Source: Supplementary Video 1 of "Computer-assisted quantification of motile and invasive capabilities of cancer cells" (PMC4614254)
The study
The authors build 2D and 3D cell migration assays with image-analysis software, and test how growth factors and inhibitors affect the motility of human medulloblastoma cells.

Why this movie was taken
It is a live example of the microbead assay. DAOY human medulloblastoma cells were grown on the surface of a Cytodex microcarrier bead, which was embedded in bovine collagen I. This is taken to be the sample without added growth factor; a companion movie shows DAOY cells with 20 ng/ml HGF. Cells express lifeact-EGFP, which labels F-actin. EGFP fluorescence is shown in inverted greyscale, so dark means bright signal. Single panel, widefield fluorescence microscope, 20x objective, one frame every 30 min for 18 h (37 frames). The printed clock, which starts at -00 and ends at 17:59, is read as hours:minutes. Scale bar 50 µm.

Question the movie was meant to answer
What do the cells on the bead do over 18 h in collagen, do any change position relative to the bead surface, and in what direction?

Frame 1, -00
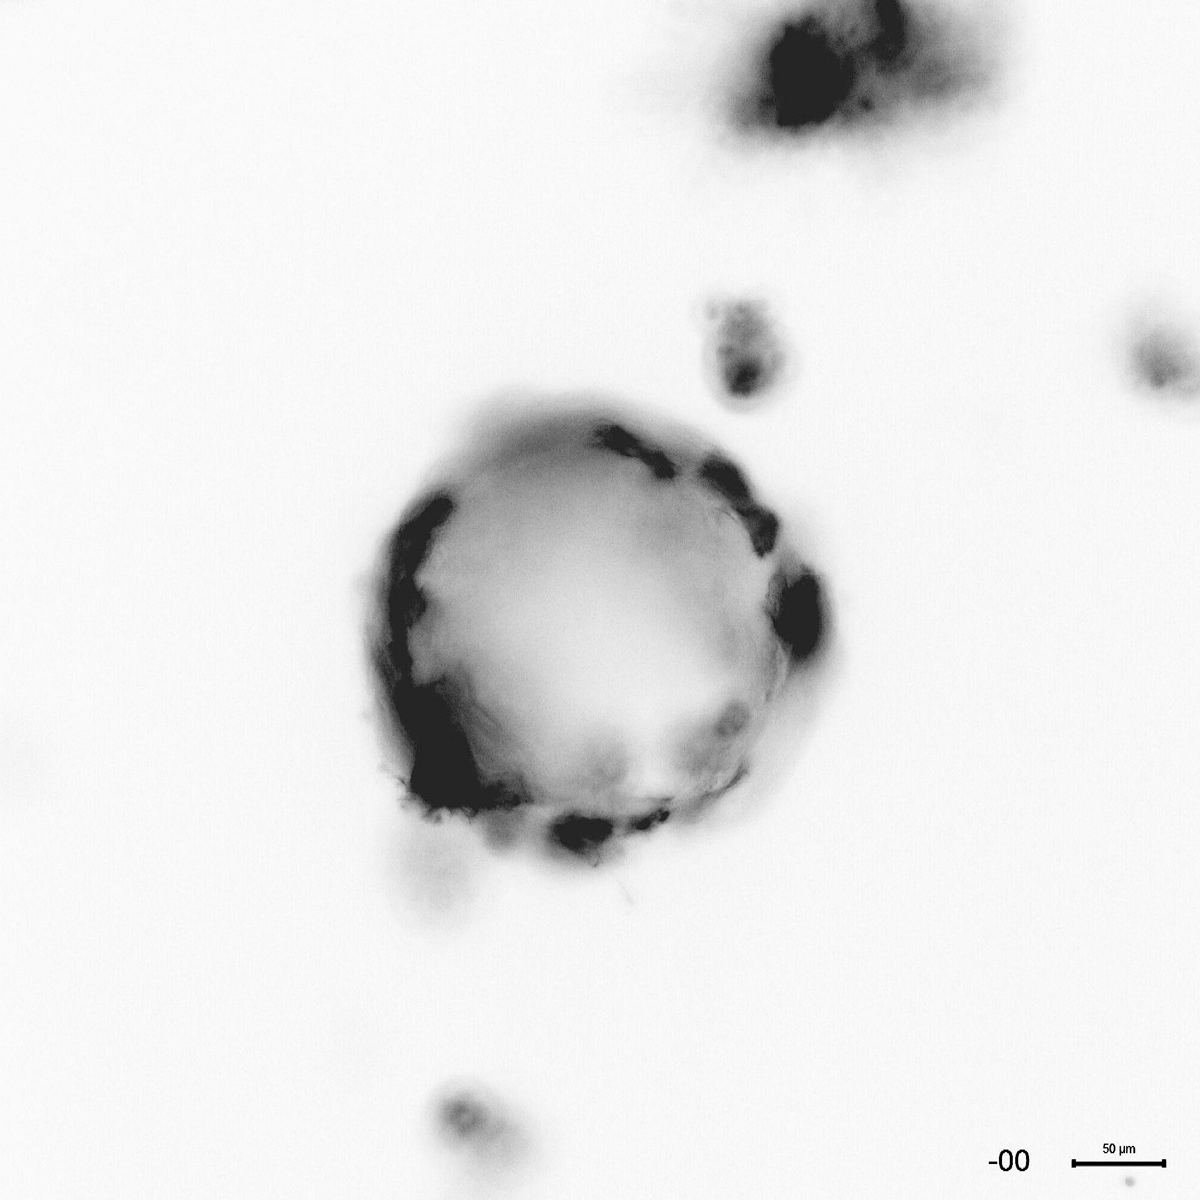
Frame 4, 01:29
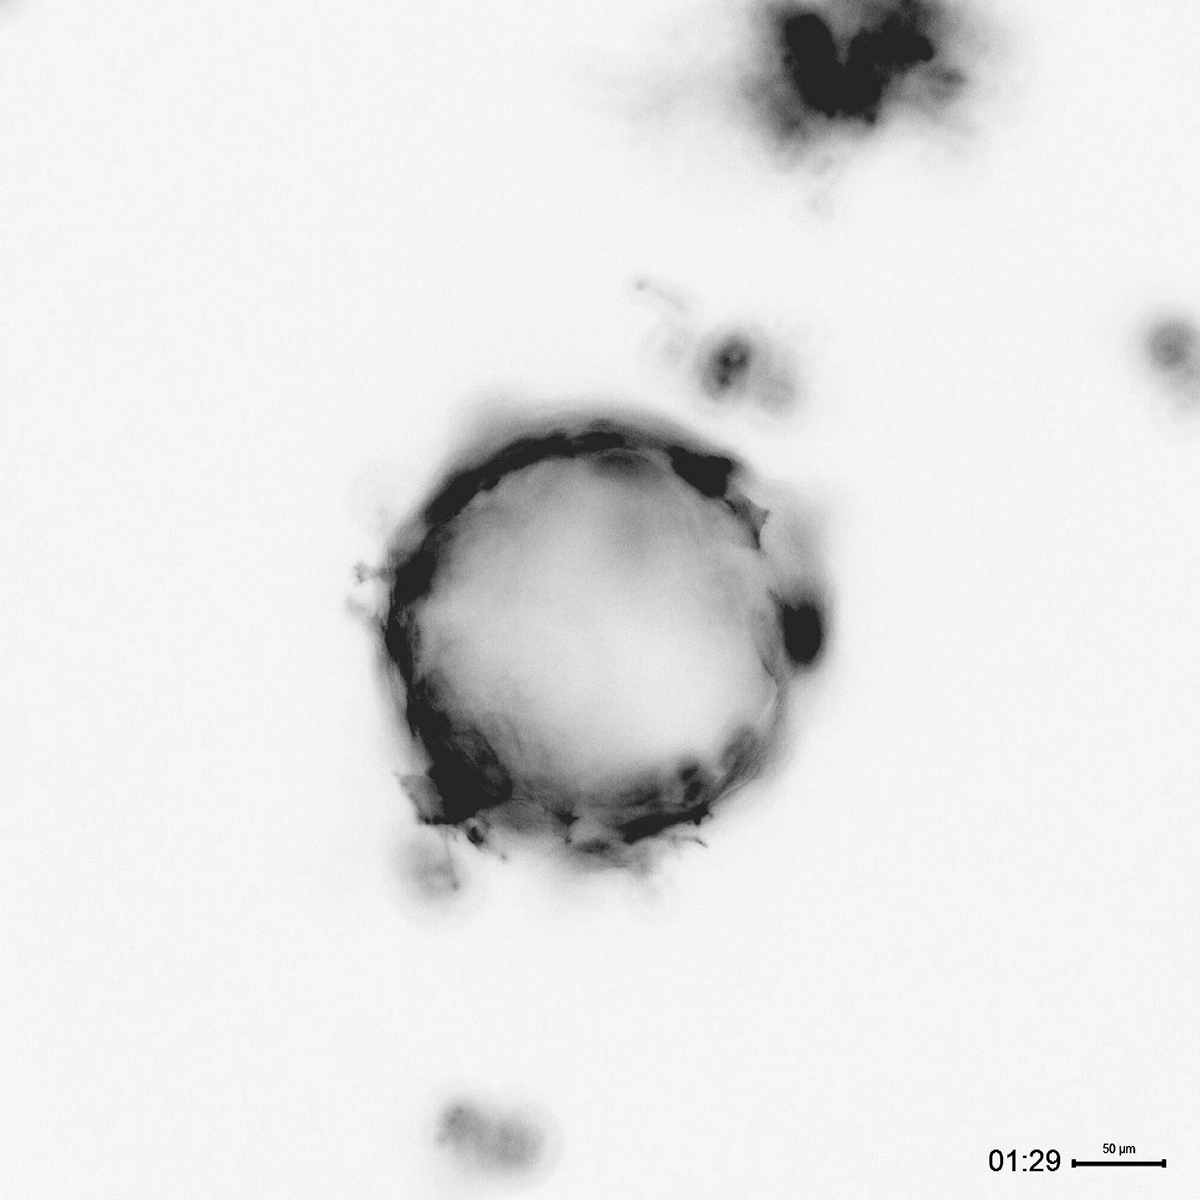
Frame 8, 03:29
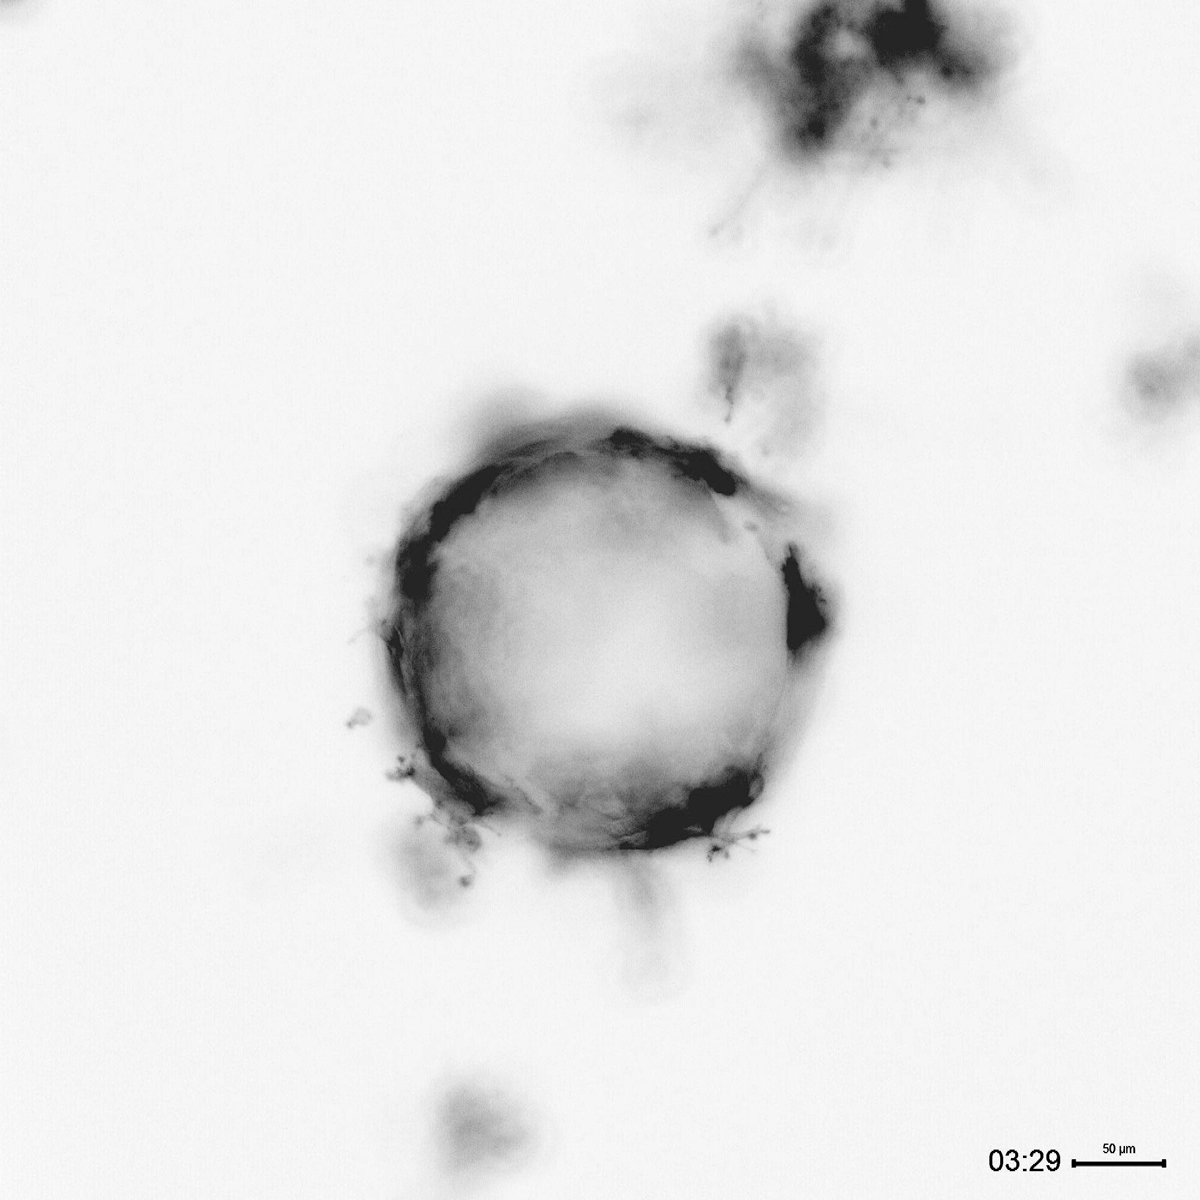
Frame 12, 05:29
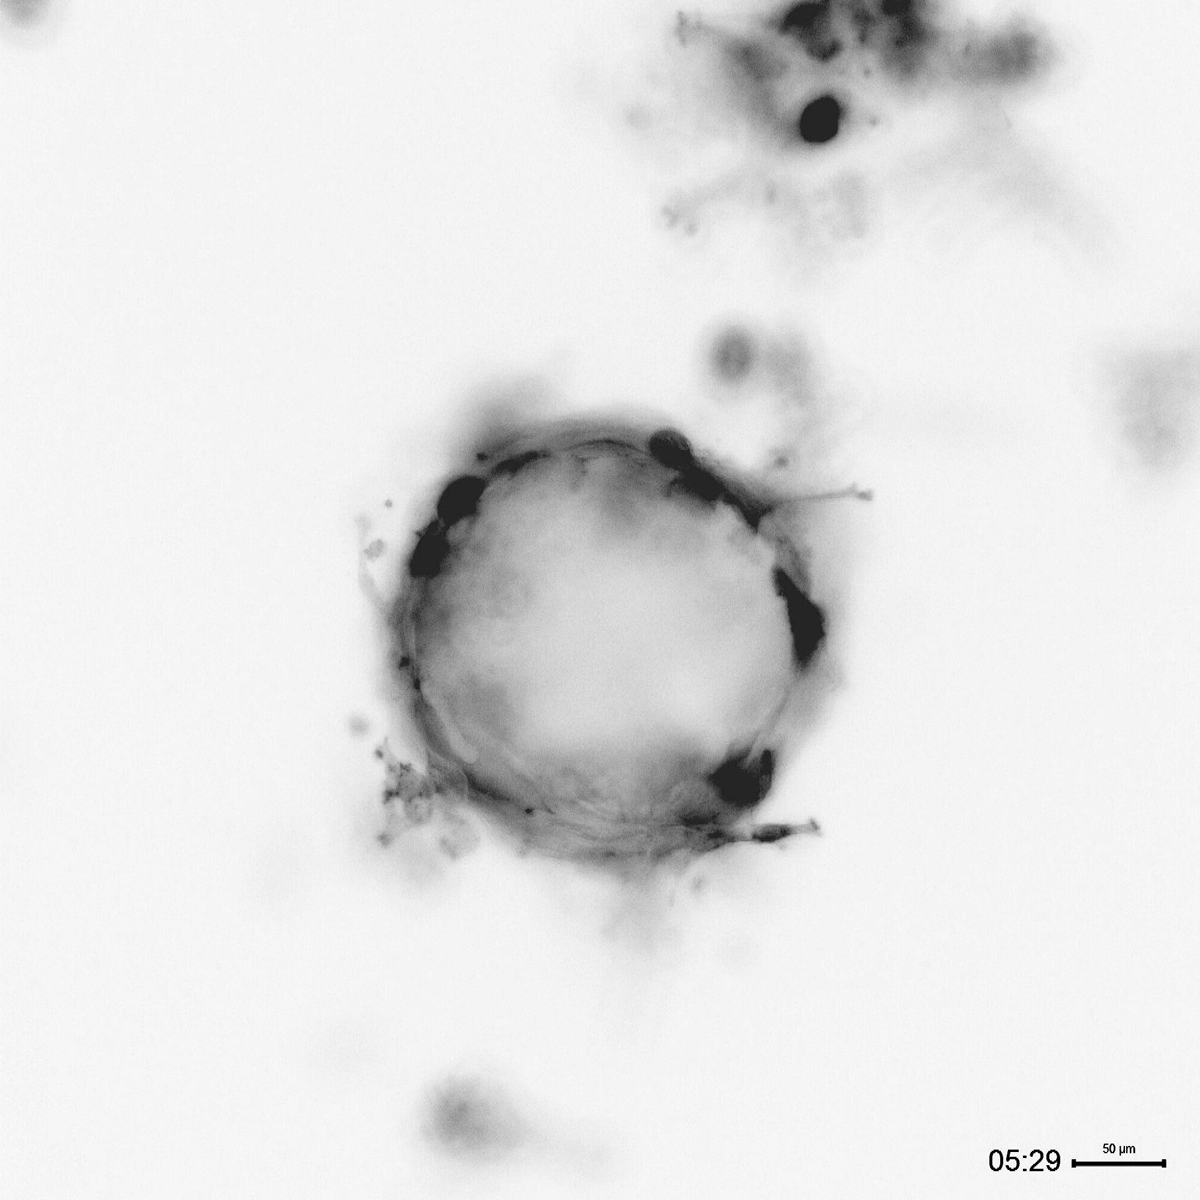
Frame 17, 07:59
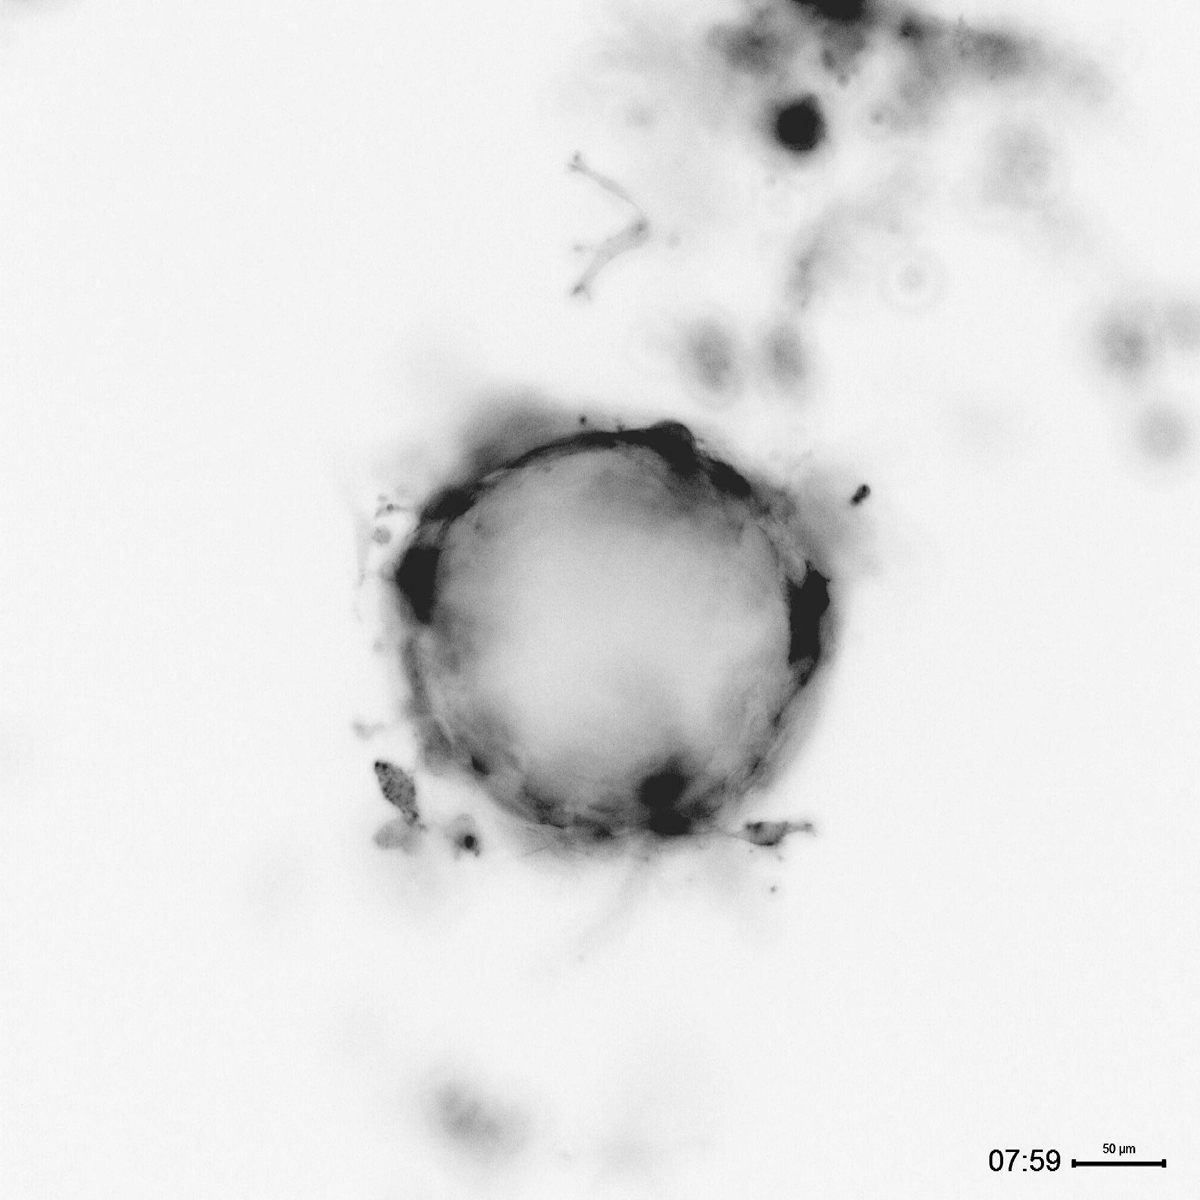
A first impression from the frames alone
The cells that leave may be the low-lifeact cells, so the reporter may hold bright cells on the bead. Seen: every clear traveller near this bead is pale, while a strongly labelled cell or cell group occupies nearly the same place on the far flank for 18 h, changing shape repeatedly. The notes explain paleness by stacking and edge-on viewing, but two observations weaken this. In frames 34-35 a pale wedge and then a pale oval body sit edge-on at the rim, touching the saturated cell. In frames 11-17 a single rounded body at the neighbouring cluster is saturated away from the bead. Brightness may therefore differ truly between cells. Established: high lifeact expression can alter actin dynamics and cell behaviour. Inference: strong expressers may be slowed, so fluorescence may under-report invasion, or low F-actin may mark an invasive state.

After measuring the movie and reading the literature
Pale leavers: shape and clipping, not shown reporter effect
Cells that crawl off the bead look paler than cells on it, but the display is overloaded on the bead and two tracked cells changed between pale and dark with little change in total signal, so the movies do not show that the actin reporter holds bright cells back.

The decisive test cannot be run. To show that the reporter holds bright cells back, one needs each cell's reporter level at the start and whether it later leaves. In all six movies the bead or spheroid is clipped and unlabelled for nuclei, so cause stays untested.

What is seen: in the control movie, gel objects are mostly unclipped (3 of 76 pooled objects have over 2% clipped pixels), while 44-76% of rim sectors are clipped. Two parts of the first reading are too strong. One detached cell at lower left is dark when round and paler when spread, its total falling only 7%. The flank mass shifts, then enlarges and merges after frame 18, so it is not shown to be one stationary cell.

Why paleness is a poor guide: both cells that could be tracked through a shape change (2 of 2) altered darkness with little change in total signal; one, off the EGF spheroid, went from pale to partly clipped while holding 31-34k. A pale sheet and a dark compact neighbour there have similar totals, the dark one being a lower bound (1 pair). On the one DAOY bead given HGF, clipped rim area fell from 52,968 to 5,641 pixels, and only 1 of 84 pooled gel objects was clipped. That the coat became the pale cells is inference.

Several measurements go the other way. The UW228 bead with HGF kept its clipped area. Eccentricity predicted paleness in only 2 of 22 frame tests, and 14 of 22 correlations between distance and total signal were negative, the direction the reporter idea predicts, though none was significant and samples were 6-21 objects. The EGF cell shrinks later and may be dying. Clipped masses persist on both DAOY beads. One rounded ball carries about 1.9 times the signal of another rounded cell, so true differences are plausible (1 against 1).

I hold stacking, shape, focus and clipping as the likeliest account, about 70%, and a reporter slowing effect at about 15%. The source paper does not raise the issue in what I read, and its bead distances use Hoechst nuclei. The slowing effect itself is published for stem cells on flat culture (PMC6397297); only its extension to these cells in collagen would be new. Unclipped confocal start images with nuclei would settle it.

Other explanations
1. High lifeact slows cells, so dimmer cells leave (about 15%). For: persistent clipped masses on 2 of 2 DAOY beads; 14 of 22 correlations in its direction, none significant; published in flat stem-cell culture (PMC6397297). Against: near loss of the clipped coat in 1 HGF bead; 1 well-tracked dark, clipped cell off the EGF spheroid, frames 25-37; partly clipped objects off the UW228+HGF bead in frames 31, 34 and 37, 5-23% clipped, fitting a branched dark cell by eye.
2. Low F-actin marks an invasive state (about 5%). For: pale gel cells. Against: 2 of 2 tracked cells change darkness with shape; the same group reports high F-actin in invasive protrusions (PMC4302160).
3. Defocus alone (about 10%). For: in the main movie sharpness falls with distance in 3 of 7 frames; non-confocal depth of field about 50 um. Against: sharp gel cells are pale too.
4. The persistent flank mass is a pile or a rounded cell: likely, untested without nuclei; it changes shape and merges after frame 18.
5. Bleaching: unlikely; main rim 13.0 to 13.9 and outside 3.3 to 8.4.

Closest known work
Nearest: PMC6397297 (opened by passages). Same: low Lifeact-TagGFP2 expressers migrate further and very high expressers are quasi-static. Differs: human mesenchymal stem cells, flat culture, adenovirus, intensity measured per cell. Left as new: only whether this holds for DAOY leaving a bead into 3D collagen, which these movies cannot test.
PMC4302160 (opened by passages): same group and cells, DAOY LA-EGFP beads in collagen with nuclear distances; high F-actin in invasive protrusions; no expression-level test in passages read.
PMC8576398, PMC11599240, PMC7717565 (search openings only): lifeact overexpression artefacts in zebrafish heart and worm muscle; lifeact-F-actin structure. Searches on lifeact level and 3D tumour invasion found no direct test.

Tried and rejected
Before/after signal of the lower-right leaver and of the frame 34-35 wedge and oval: rejected, segments merged with the rim. Distance-versus-total-signal test in gel objects: inconclusive, 0 of 22 significantly negative, 14 of 22 negative, 1 of 22 significantly positive (main frame 29, rho 0.52, p=0.04); segments include fragments and blurred cells, frames are not independent. A simulated strong relation was found 98.6% of the time at n=25, but real samples were 6-21, so it only argues against strong effects. In a check many clipped UW228+HGF components lie on the bead face and were discarded by position. Brightness was not compared across movies: clip levels differ (37 versus 0). EGF spheroid displacement was not used because the spheroid drifts.

